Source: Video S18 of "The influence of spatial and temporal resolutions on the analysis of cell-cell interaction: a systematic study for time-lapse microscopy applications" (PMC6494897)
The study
The authors use simulated videos and real co-cultures on microfluidic chips to ask how pixel size and frame rate affect cell tracking and measures of cell motility and immune-cancer interaction.

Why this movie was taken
It is one of seven cropped regions (S12-S18) from the comparative (treated) case; S6-S11 are the controls. The treatment is not named in the text. Human BT474 breast cancer cells (HER2+) and PBMCs (peripheral blood mononuclear cells from healthy donors) were seeded together at 1:10 in a 3D collagen I gel in a microfluidic chamber. Cells are unlabelled; this is greyscale transmitted light, single panel. Each crop is centred on one target cancer cell. Images were taken every 20 s for 3 h at 0.454 µm/pixel, so the field is about 137 µm wide. No clock or scale bar is printed. The file has 541 frames, matching 3 h at 20 s.

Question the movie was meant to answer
How do immune cells move around the central target cell, and do they interact with it, and for how long?

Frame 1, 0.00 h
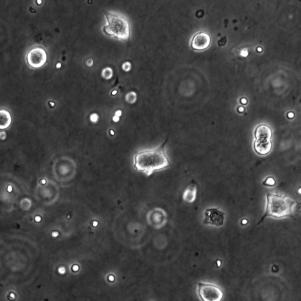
BT474 breast cancer cells and human PBMCs share a collagen I gel, where immune cells must find their targets by crawling between fibres. PBMCs are mostly T cells, B cells, NK cells and monocytes. In other co-cultures, they search by amoeboid movement and pause on a target when receptors engage; NK cells can then kill, and antibody bound to HER2 can strengthen this through Fc receptors. A related study of BT474 cells and PBMCs on chip used the HER2 antibody trastuzumab (PMC7203117), but the treatment here is unnamed, so that route is only a possibility. The movie tests whether immune cells visit the central cancer cell, and for how long.

At the start, the target appears alive and attached to collagen: it is spread and angular, with a thin process extending from one corner. A short bright bump on its opposite edge is either a cancer-cell protrusion or a small immune cell already touching it; no other in-focus immune cell does. The bright, compact bodies are probably PBMCs, some in pairs or loose groups, though at the stated scale the smallest are only 2-3 µm wide, against 6-8 µm for circulating leukocytes (PMC5529452), and may be fragments. A nearby teardrop-shaped cell looks polarised, as a migrating cell would.

Other cancer cells are round or spread; one dumbbell-shaped pair may be finishing division or simply adhering, and a dark, granular cell may be dying. Ringed, blurred cells lie at other depths, so contacts above or below the target could be missed.

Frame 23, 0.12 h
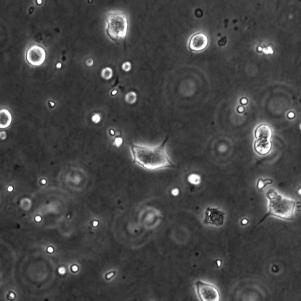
A small immune cell leaves the target here. The bright bump on the target's lower edge rounds up and separates within the first minute, so it was most likely a PBMC in contact or overlapping at another depth, not a cancer-cell protrusion. It moves about 10 µm in four to five minutes (about 2 µm/min at the stated scale and timing), stretching during its fastest steps, then stops at about 0.10 h, which fits intermittent amoeboid crawling. Because contact preceded the movie, its full duration is unknown.

Another presumed PBMC approaches from the opposite side. What looked like a pair becomes one compact, shape-changing body, slips past a stationary particle and stops short of the target. This suggests a single cell constricted between fibres, though two adhering cells remain possible. The teardrop cell rounds up, then shifts, probably while repolarising.

The target stays spread and extends sharper corners, without blebbing or rounding, so the encounter has caused no visible damage. Many of the smallest bodies never move, supporting debris or inactive cells.

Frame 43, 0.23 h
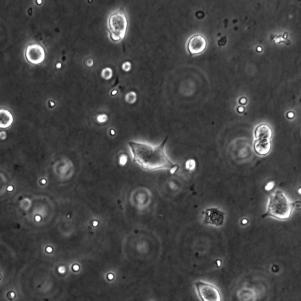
Immune cells now probe the target in short, changing encounters rather than engaging it stably. The larger PBMC-like cell crawls to the cancer cell's tapered corner, meets or nearly meets it for a minute or two, then becomes irregular and backs off. The PBMC from the opposite side turns bilobed, rounds up and skirts the target's flank, leaving a narrow gap.

The small cell that left earlier rests below the target, then moves about 8 µm back to that corner in one to two minutes and remains there. It stretches into an elongated body as it moves and rounds up on arrival, as in its first run, so active crawling is likely, although a defocused cell passing its former position could have nudged it.

Several other defocused cells also shift, so traffic extends through the gel's depth. Near the upper edge, a PBMC leaves a stationary particle and spreads ragged protrusions, consistent with active crawling.

The target lengthens its corners without blebbing or rounding, so no damage is visible.

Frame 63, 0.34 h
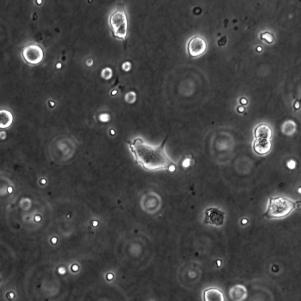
The target now has its closest immune contact so far. The PBMC that had been skirting its flank crosses the gap within about a minute, overlaps the cancer cell's edge and moves along it to the upper corner. There its bright, compact body gives way to a curved contour merged with the target's outline. It has probably flattened onto or beneath the target; internalisation is possible but cannot be shown in a single plane. Contact or overlap has lasted about five minutes and continues, unlike the brief touches before.

At the tapered corner, the small body stays attached while the larger PBMC keeps changing shape beside it, consistent with local probing.

The spread cancer cell nearest the dumbbell pair is also visited: a PBMC meets irregular protrusions at its corner, then leaves at about 2 µm/min. The protrusions retract and that cell becomes brighter and more compact, a contraction that contact may or may not have triggered. A cancer cell at the lower edge also rounds, without visible PBMC contact beforehand. The target remains spread, with no clear sign of death.

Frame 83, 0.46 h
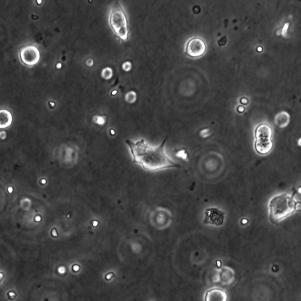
The target now holds two immune contacts while a third ends. The small cell at its tapered corner detaches after at least seven minutes there, then curves away at about 5 µm/min, changing shape and drifting out of focus. It moves opposite to a nearby defocused cell, which supports active crawling. The target's freed corner lengthens into a thin process. The larger PBMC stays within a few micrometres, deforming repeatedly as if probing.

At the upper corner, the merged contour persists and becomes irregular as it shifts inward over the target, favouring a PBMC spread on or under it. This contact or overlap has lasted about twelve minutes; the target keeps its sharp corners and shows no clear damage.

The contracted neighbouring cancer cell re-spreads broadly, so its contraction was reversible rather than lethal. Another PBMC passes the dumbbell pair without stopping. Toward the lower edge, a small body that had already shifted in two short bursts pauses, then elongates and moves again, so this quiet body is an intermittently motile cell, not debris.

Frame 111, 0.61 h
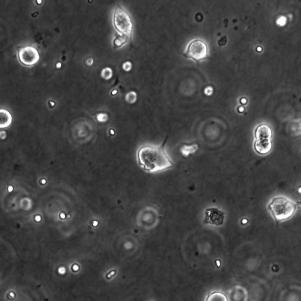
The target pulls in its rear corner while an immune cell stays on or under it. The PBMC that had merged at the upper corner first slides down: by about 0.49 h its irregular contour has crossed the rear of the cancer cell to the lower flank, and a small rounded profile is recognisable there from about 0.57 h. Only from about 0.53 h does the upper corner retract several micrometres, leaving a smooth, compact, brighter outline. The opposite process and tapered corner persist, so this looks like local actomyosin contraction with loss of adhesion rather than general rounding. No obvious blebbing appears. Since the PBMC had already left that corner, direct contact there is a doubtful trigger, though its passage along the rear may have loosened adhesions.

The larger PBMC overlaps the target's edge, slides to the tapered corner, stretches against it, then separates after a few minutes and elongates away.

The small cell that left crawls on at roughly 5 µm/min, then stops, rounds and stays put, so its motility is intermittent. The cancer cell that had re-spread contracts again, suggesting recurrent shape changes, while a rounded one extends a thin skirt, probably attaching. A rounded body bulges from the spindle-shaped cancer cell's tip, either an emerging PBMC or a protrusion.

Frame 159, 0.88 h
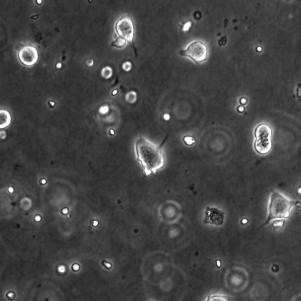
The PBMC that had merged with the target probably re-emerges at its lower tip. Its rounded profile stays inside the target's outline at the lower flank from about 0.57 to 0.72 h, and at 0.73 h a compact bright body pushes out from that very spot. It stands out by 0.78 h, is hard to separate from the target's edge at 0.83 h and shows again at 0.88 h. This path favours a cell that lay over or under the target; a bleb is less likely, though one plane cannot show whether it was briefly internalised. Meanwhile the target re-extends its upper corner and withdraws its tapered one, turning its long axis. This active remodelling, without general rounding or collapse, argues that it is alive.

The larger PBMC rounds and then deforms nearby without regaining contact. The small intermittent crawler restarts after 0.70 h, returns toward the target at roughly 4 µm/min and stops about 8 µm from its thin process.

The neighbouring cancer cell spreads again, faster after 0.74 h, and gains a bright body at its lower edge by 0.88 h, either a visiting PBMC or a protrusion. Another PBMC enters at the upper edge and crawls toward the cancer cell with the skirt, which extends a pointed process.

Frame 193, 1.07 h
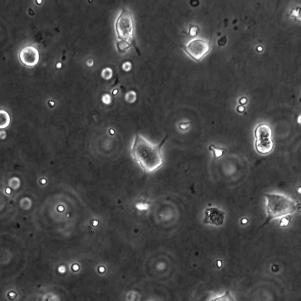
The PBMC detaches from the target and crawls off as an independent cell. The compact body at the target's lower tip becomes two-lobed at 0.91 h, clears the cancer cell's edge by 0.94 h and crawls about 15 µm away, briefly trailing a thin process, probably a uropod-like tail. It is probably the cell that reached the target at about 0.26 h: its profile can be followed within the target's outline, least surely at 0.49-0.56 h, which gives roughly 40 minutes of contact or overlap. The target stays angular and re-extends its upper corner without blebbing or collapse, so this long encounter has caused no visible death.

The larger PBMC also crawls away, deforming repeatedly with a narrow extension pointing back toward the target. The small crawler stays still until 1.03 h, then shifts about 9 µm.

Elsewhere, the body on the neighbouring cancer cell changes shape and partly separates, favouring a visiting PBMC. The upper PBMC stretches, then reaches, or nearly reaches, the skirted cancer cell, whose pointed process has retracted.

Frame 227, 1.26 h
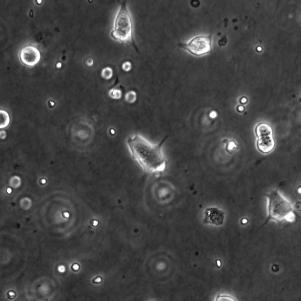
The PBMC that left the target turns back and contacts it again, so its departure was a temporary excursion. From 1.10 h it repolarises and crawls back at roughly 2 µm/min, trailing a small lobe, meets the lower corner at about 1.22 h and overlaps it by 1.26 h, some 17 minutes after leaving. Attraction, fibre-guided crawling or chance could explain the return. A defocused cell shifts nearby at another depth. The target stays angular, extends its upper corner and narrows, with no visible sign of death.

The small crawler separates from the defocused cell it overlapped, travels about 15 µm away in a few minutes, then stops, again showing intermittent motility. The larger PBMC keeps deforming with little net travel.

The upper PBMC reaches the skirted cancer cell and loses its separate outline by about 1.13 h. A textured, rounded profile then shifts about within that cell's outline, as the target's visitor did, so the PBMC has probably spread over or under it; the cancer cell brightens and regrows a pointed process. The neighbouring cancer cell keeps a compact visitor at its edge.

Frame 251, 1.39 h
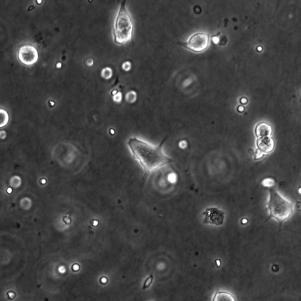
The immune cells switch between crawling along cancer cells and leaving them, so target contact remains transient. The returning PBMC slides up the target's flank by 1.30 h, reverses, becomes two-lobed and clears the edge by 1.39 h. This second visit lasts about 9 minutes. Meanwhile the small crawler restarts, covers about 10 µm in some one-minute steps, meets or nearly meets the target's thin process around 1.34 h, then turns away. The target sharpens its corners without blebbing or rounding, so neither visit causes visible damage.

The larger PBMC stops lingering and crawls to the dumbbell pair at roughly 1.7 µm/min, trailing small lobes. It touches the pair by about 1.34 h and flattens against one cell, suggesting adhesion.

At the skirted cancer cell, a compact body emerges on the far side and separates, favouring a PBMC that passed over or under it; the cancer cell rounds up. The neighbouring cell's visitor glides along its edge to the apex, confirming a motile PBMC rather than a protrusion.

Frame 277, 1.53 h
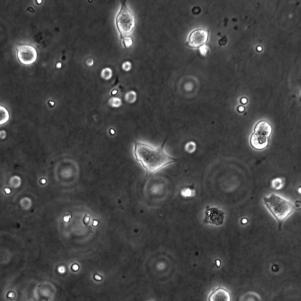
The target is now free of in-focus immune contact: its former visitor lobes, rounds and elongates again while moving about 10 µm farther away. The small crawler loops out roughly 10 µm and most of the way back without touching it. The target draws in its rear corner and extends processes at the opposite end, again without blebbing or collapse.

The PBMC on the dumbbell pair slides around the lower cell and is no longer separable by 1.53 h, having probably spread over or under it. The neighbouring cancer cell's visitor moves down its flank, backs up, rounds and clears the edge by 1.51 h as the cell's apex retracts. The PBMC at the skirted cell regains contact and shifts to its lower side. A compact body emerges again at the spindle cell's tip, probably a PBMC.

Near the lower edge, a small body travels about 40 µm, reaching roughly 8 µm/min after 1.46 h. Its neighbours stay put, so fast amoeboid crawling is likelier than flow.

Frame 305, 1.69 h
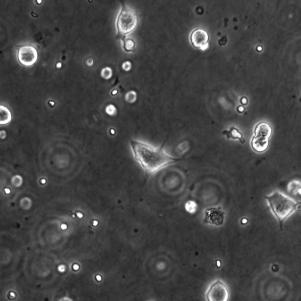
The PBMC hidden at the dumbbell pair re-emerges and leaves, supporting the idea that it had spread over or under the cancer cells. By 1.56 h it pushes ragged protrusions out beside the upper cell. It slides past the cleft to the lower cell, stretches, and clears the edge by 1.66 h, trailing short processes. If this is the same cell, contact or overlap lasted about 19 minutes, and both cancer cells stay intact.

The target's former visitor trails briefly, rounds and travels about 7 µm farther away. The ring-shaped PBMC near the target's process, probably the small crawler, suddenly elongates, shifts closer and defocuses at 1.69 h; it has probably changed depth, so contact is uncertain. The target lengthens its rear corner without blebbing.

The neighbouring cancer cell's visitor returns and glides along its upper flank as its corners sharpen. At the skirted cell, now rounder, the PBMC overlaps, backs off and overlaps again, consistent with repeated probing. Two small bodies below the target meet by 1.56 h, then separate.

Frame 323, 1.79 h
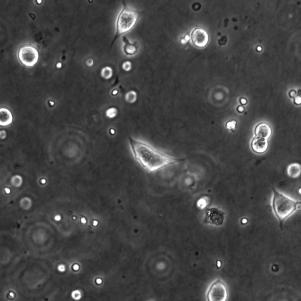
The small crawler, as I probably identified it, now makes a brief visit to the target. It comes into sharper focus at the target's process by 1.71 h, overlaps the tip for about two minutes, separates, then moves roughly 8 µm away and defocuses, probably crawling to another depth. The target smooths its flank and stays sharply tapered, without blebbing or collapse.

The target's former visitor becomes two-lobed at 1.72 h, rounds up and reaches or nearly reaches the dark, granular cell. The PBMC from the dumbbell pair retracts its ragged protrusions and compacts, pausing nearby.

Other contacts also end or shift. The neighbouring cancer cell's visitor clears its edge by 1.74 h and rounds as that cell draws in one corner and sharpens its apex. The skirted cell's PBMC slides around its underside to the opposite flank, becoming two-lobed. At the spindle cell, the body pulls away with its own process, favouring a separate PBMC over a protrusion.

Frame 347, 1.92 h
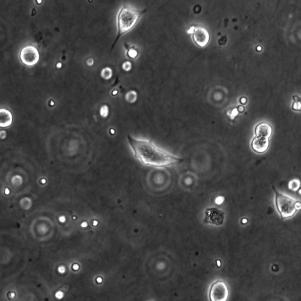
The target's former visitor now samples the dark, granular cell and leaves. It becomes lobed, overlaps that cell's upper edge by about 1.83 h, flattens there, then elongates and clears it as a compact body by 1.92 h. This encounter of roughly 4-5 minutes leaves the granular cell unchanged, so it looks like brief probing rather than engulfment.

The target draws in its lower corner and lengthens into a spindle, without blebbing. A cell just below it sharpens into rings but stays out of focus, probably changing depth, so contact remains uncertain.

The PBMC from the dumbbell pair resumes crawling, reaching a stationary small body. The neighbouring cancer cell's visitor moves partly out of view, then returns close to its upper edge as that cell retracts its lower point. The skirted cell's PBMC flattens against its flank and slides upward, still in contact. Near the lower edge, a small cell elongates, reverses and crawls back at about 3 µm/min, again showing active motility.

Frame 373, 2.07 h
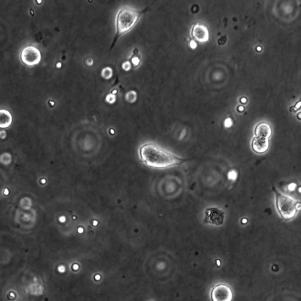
The target pulls in its rear corner, keeping a long process at the opposite end. The corner holds until about 2.02 h, then withdraws roughly 5 µm within three minutes, leaving a smooth, bright, teardrop-shaped cell. This probably reflects local adhesion release and actomyosin contraction, as proposed for the earlier retraction; there is no blebbing or collapse.

Just before, a small defocused PBMC, probably the small crawler, passes the target's process, overlapping it near 1.97 h and emerging on the far side by 1.99 h. It covers about 15 µm in three minutes, then slows. It seems to pass above or below without stopping, and since the retraction comes later at the other end, a causal link is doubtful.

The former visitor becomes ragged, then crawls about 13 µm from the granular cell without touching the target again. The dumbbell visitor leaves its small body and compacts. The skirted cell's PBMC slides back down the flank, and another PBMC near the lower edge blurs progressively, probably crawling to a different depth.

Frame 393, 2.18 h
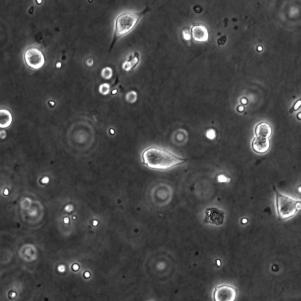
The target gets no in-focus contact, though immune cells move closer on three sides. The dumbbell visitor crawls about 9 µm toward it, becoming two-lobed at 2.12 h, as when a cell squeezes through fibres, then rounding up. The former visitor elongates and edges about 5 µm back. Both remain some 15 µm or more from the target's process, so attraction cannot be told from chance. The small crawler rounds up by 2.08 h and stays just above the flank, still defocused. The target keeps its teardrop shape without blebbing.

At the skirted cell, the PBMC turns ragged and climbs the flank, still touching. The neighbouring cancer cell's visitor reaches its upper edge, then is lost by 2.14 h: it has left view or spread over or under that cell.

Near the left edge, a PBMC crawls about 20 µm at roughly 3-4 µm/min and joins a stationary small body. Below it, another travels about 16 µm, sharpening and then blurring as it changes depth. Two small bodies meet and separate, their identities unclear.

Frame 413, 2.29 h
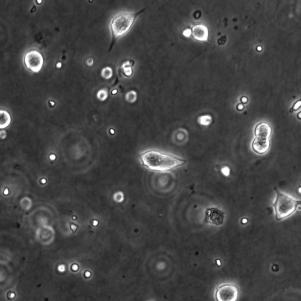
The target remains untouched in focus and re-polarises: its rounded rear narrows and pushes out a short point from about 2.25 h, turning the teardrop into a spindle. This probably reflects renewed adhesion after the last retraction, and shows no blebbing or collapse.

Immune cells approach without engaging. The former visitor edges closer, trailing a small tail, then after about 2.22 h turns and drifts away, so its approach gives no support to sustained attraction. The dumbbell visitor lobes and crawls about 7 µm, mostly past the target. The small crawler stays put. A defocused cell deforms at 2.23 h and slides about 6 µm under the target's lower edge, overlapping it from another depth, so contact is uncertain.

Below the target, a small PBMC-like cell runs roughly 25 µm at about 6 µm/min, turns sharply, and defocuses slightly. Near the left edge, one of the two paired small bodies leaves and stops about 11 µm away, a transient encounter. The skirted cell's PBMC turns ragged, then compacts, still touching.

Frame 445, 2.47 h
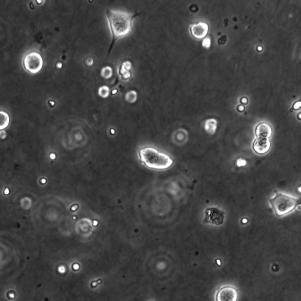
The target begins to lose its front process: the taper shortens only slightly until about 2.40 h, then withdraws roughly 4 µm within four minutes, leaving a brighter, thicker cell with only a short point. As in its rear retractions, local adhesion release and contraction probably drive this; there is no obvious blebbing or collapse.

Earlier, the small fast PBMC from below the target resumes running. It crosses the gap, overlaps the target's rear end at about 2.35 h, then passes a stationary body by 2.38 h and continues away, averaging about 5 µm/min. It blurs repeatedly, so it may pass at another depth. Because the main retraction follows later at the opposite end, causation is doubtful. The defocused cell beneath the target also slides out from its edge.

The former visitor lobes, stretches and crawls about 8 µm farther away, toward the dumbbell pair. The dumbbell visitor deforms repeatedly with little travel. The skirted cell's PBMC lobes and slides around to its underside, while the spindle-shaped cancer cell spreads a new corner.

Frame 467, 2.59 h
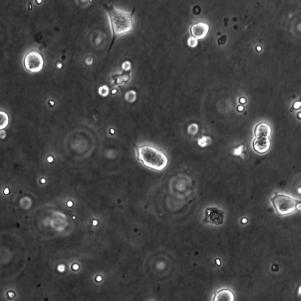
The target, still free of in-focus contact, completes the retraction begun at its front: the last point is lost by about 2.49 h, that end draws in another 2-3 µm and the cell becomes a smooth oval with a small rear point, without obvious blebbing or collapse. Meanwhile, a defocused cell emerges from another at 2.55 h and moves about 17 µm in two to three minutes, nearing the target's rear at a different depth.

Immune cells now meet each other. The small crawler sharpens into focus and moves about 6 µm away from the target; the dumbbell visitor touches it around 2.51-2.53 h, then slides past, a passing encounter. The former visitor turns ragged and nears the dumbbell pair.

Below the spindle-shaped cancer cell, a round PBMC that had not moved since the movie began leaves its group just after 2.47 h, crawls about 16 µm in five minutes, then slows and blurs beside that cell. A long-resting body can therefore be a viable cell that has not yet started crawling. The PBMC that earlier left the spindle cell and has since pressed against a round group member turns ragged again and separates from it; it was equally irregular when crawling before, so active spreading is likelier than damage. The skirted cell's PBMC slides along its underside and rounds up, still touching.

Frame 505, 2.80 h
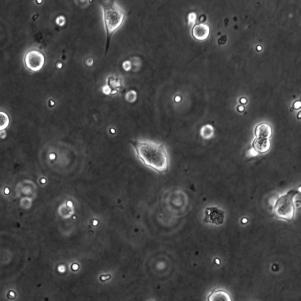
The target re-spreads after its retraction: it stays a smooth oval until about 2.69 h, then flattens, broadens and extends angular corners, probably through renewed protrusion and adhesion. Both retractions have therefore proved reversible, and there is no blebbing or collapse.

The defocused cell near its rear overlaps that corner at 2.62 h without stopping. It sharpens as it continues to the group below the spindle cell, covering about 45 µm at roughly 4 µm/min. It probably passed at another depth.

The small crawler apparently condenses from a ring to a compact bright body by 2.66 h, moves about 15 µm from its starting place with a brief tail, and stops. It now resembles the tiny bodies I suspected were fragments, so some may be cells. The dumbbell visitor rounds up without reaching the target.

The former visitor reaches the dumbbell pair by about 2.73 h and presses against the lower cell. The skirted cell's PBMC becomes inseparable at 2.69 h, then emerges on the opposite side and elongates outward.

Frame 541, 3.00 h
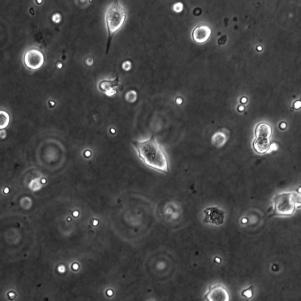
The target ends the movie apparently alive and re-anchored. From about 2.90 h its upper edge bows inward between two sharp corners, as expected for a contractile cell held by separate adhesions, and its opposite end sharpens. It shows no blebbing or collapse. A defocused cell nears that edge by 3.00 h, so contact at another depth remains possible.

Elsewhere, the skirted cell's PBMC clears its edge by about 2.90 h, ending nearly two hours of repeated contact, with only short separations, and the cancer cell is still intact. The former visitor slides beneath the dumbbell pair to its opposite side, still touching. The small body that left its pair near the left edge at about 2.2 h, and has rested since, elongates and crawls about 16 µm toward the target between 2.87 and 2.93 h, then stops roughly 20 µm short. It is therefore an intermittent crawler that paused for more than half an hour, not a fragment.

Over three hours, visible target visits were mostly brief, with one likely 40-minute encounter and no visible killing. Later death cannot be excluded.

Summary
Unlabelled PBMCs move through collagen by stop-and-go, shape-changing crawling, mostly at about 2-8 µm/min at the stated scale, and sample cancer cells they meet. The target starts spread and anchored, with a small cell touching or overlapping it that leaves within a minute. At about 0.26 h a PBMC contacts its flank and by 0.34 h has merged with its outline. Its profile slides to the lower flank, and a compact cell, probably the same one, emerges there at 0.73 h, leaves by 0.94 h, returns at about 1.22 h and clears the edge again by 1.39 h. Other touches last minutes, and later visitors mostly pass by or stay at other depths. PBMCs also visit neighbouring cancer cells, including one contacted repeatedly for nearly two hours, without visible killing. The target, meanwhile, repeatedly detaches and re-spreads, probably by contracting as local adhesions release. It pulls in a corner at about 0.53-0.61 h, becomes a teardrop near 2.07 h and an oval by 2.59 h, then regains angular corners by 3.00 h, still attached and without obvious blebbing.

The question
The movie answers this partly. Immune cells move intermittently around the target, and several contact it or overlap its edge. Most visits last from one to about ten minutes. One contact or overlap probably lasts roughly 40 minutes (about 0.26-0.94 h); the PBMC's profile can be followed within the target's outline, least surely at 0.49-0.56 h. Its emergence at 0.73-0.94 h and its return at 1.22-1.39 h are the best evidence of interaction. From 1.79 h no clear in-focus contact is seen, although defocused cells overlap the target. The target appears intact at 3.00 h. One focal plane cannot separate contact from overlap, and immune types are unknown. The 541 frames all differ and change at an even pace, which fits one image every 20 s. The distance scale is less sure: many compact bodies are smaller than the 6-8 µm of circulating leukocytes (PMC5529452), so distances and speeds could be underestimated. One region cannot show a treatment effect without a quantified comparison with the controls.

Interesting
First, the target repeatedly retracts and re-spreads, and untouched ends retract too. Cancer cells in two control videos (S6 and S8) also pull in processes, round up and extend new ones. This suggests adhesion-contractility cycles that need no treatment, and they could mimic immune damage in shape-based scoring. I am confident of the shape changes, less so of the cause, since PBMCs are present in the controls too. Cancer cells without PBMCs, myosin inhibition and labelled adhesions would test it.

Second, PBMCs lose their separate outline on cancer cells, a rounded profile shifts within the cancer cell's outline, and a similar body later emerges elsewhere on its edge, as on the target (0.34-0.73 h) and the skirted cell (1.1-1.3 h). They may flatten over or under them; brief internalisation is less likely. Confidence is moderate, as identity is inferred. Two-colour confocal stacks would decide.

Third, rest does not mean death. One round PBMC stayed within about half a micrometre for 2.47 h, then crawled 16 µm in five minutes; a small crawler paused for more than half an hour before running again at 2.87 h. Several other small bodies never moved and could be debris or resting cells. Switching is certain, but its trigger is unknown. Lineage and viability dyes with longer tracking would show which cells switch, and cell-free collagen regions would test whether cancer cells promote it.

